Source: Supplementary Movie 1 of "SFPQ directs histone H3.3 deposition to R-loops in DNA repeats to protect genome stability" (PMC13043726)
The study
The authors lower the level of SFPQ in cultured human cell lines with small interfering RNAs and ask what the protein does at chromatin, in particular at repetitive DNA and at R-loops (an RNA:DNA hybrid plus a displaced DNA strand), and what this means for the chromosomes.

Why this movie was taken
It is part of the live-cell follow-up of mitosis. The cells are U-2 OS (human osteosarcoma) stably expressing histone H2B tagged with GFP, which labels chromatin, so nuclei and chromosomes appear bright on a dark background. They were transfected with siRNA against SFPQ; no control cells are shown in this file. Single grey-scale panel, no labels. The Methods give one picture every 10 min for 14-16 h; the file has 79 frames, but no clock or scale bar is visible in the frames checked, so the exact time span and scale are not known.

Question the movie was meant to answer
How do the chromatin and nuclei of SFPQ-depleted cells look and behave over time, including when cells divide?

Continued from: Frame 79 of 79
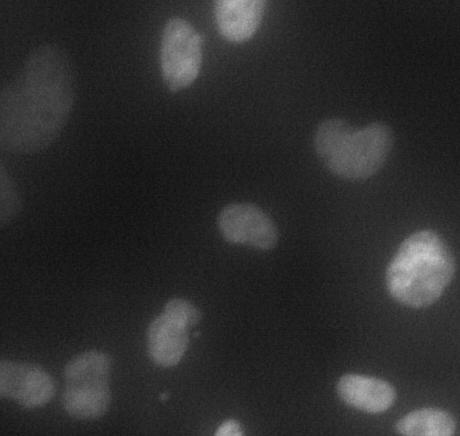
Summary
Interphase U-2 OS cells hold H2B-GFP-labelled chromatin in a pliable nucleus. At mitosis the chromatin condenses, is divided by the spindle and decondenses in two new nuclei. At the nominal 10 min per frame, the movie spans about 13 h. For over 3 h the cells crawl while their nuclei fold and recover; one nucleus already has a small chromatin body beside it (frame 1). Two cells, neighbours from the start and perhaps sisters, are in mitosis by about 3 h 50 min (frame 24) and have parted their chromosomes by 4 h (frame 25), in near-equal halves where this could be measured. The sets then overlap in view (frame 26). Misshapen daughters emerge by about 5 h (frame 31), stack into compact bright bodies around 6 h (frame 37), and come apart by about 9 h (frame 55). One pair then has small chromatin bodies nearby. A third cell shows clean, parallel anaphase plates at about 10 h 40 min (frame 65), and its daughters decondense within a few frames. By frame 79 all visible cells are in interphase. No clear cell death is seen.

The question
The movie answers this partly. SFPQ-depleted cells can condense, align and separate their chromosomes: the third division is orderly (frames 60–68), with no visible bridge or laggard. The file is described as showing mitotic defects, and the best candidates lie in the first two divisions: faint strands between the sets at frame 25, misshapen touching daughters at frames 29–37, and small bodies afterwards. These fit bridges or lagging chromosomes, but also overlap, and both pairs later separate (frame 55). The migrating cell's daughters end with almost equal H2B signal (frame 65), so no gross imbalance remains. Probable micronuclei accompany both of them (frames 55–79), yet their mother already had a similar body. Nuclear folding is common throughout. With three divisions, no control and no measure of R-loops or DNA damage, no defect can be assigned to SFPQ loss.

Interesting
1. A cell with a small chromatin body gives rise to daughters with similar bodies (frames 1, 24, 55, 79). In HeLa cells under replication stress, dividing cells with micronuclei often produce daughters with additional ones (PMC2851613), and in PtK1 cells it is the micronuclear chromosome that missegregates (PMC6505630). I am fairly sure the bodies contain H2B, moderately sure the detached ones are micronuclei, and unsure of their ancestry. Photoactivating H2B in the body before mitosis, with lamin and centromere markers, would test this.

2. Sister nuclei of the first two divisions stay touching or stacked for about 4.5 h, and one pair touches again at its tips until about frame 64, whereas the third pair remains apart for the 2 h 20 min it can be followed. Delayed abscission, a shared cytoplasm or an ultrafine bridge could explain this, as could crowding. The contact is clear; its cause is a guess. Membrane and midbody markers, plus PICH for ultrafine bridges (PMC8565832), would distinguish these, with control siRNA.

3. Interphase nuclei fold deeply and recover within tens of minutes (frames 10–20), without losing H2B signal in the cell measured. Cytoskeletal force on a soft lamina is likely, but a role for SFPQ is unknown. Imaging lamin and actin, inhibiting myosin, and restoring siRNA-resistant SFPQ would test both.

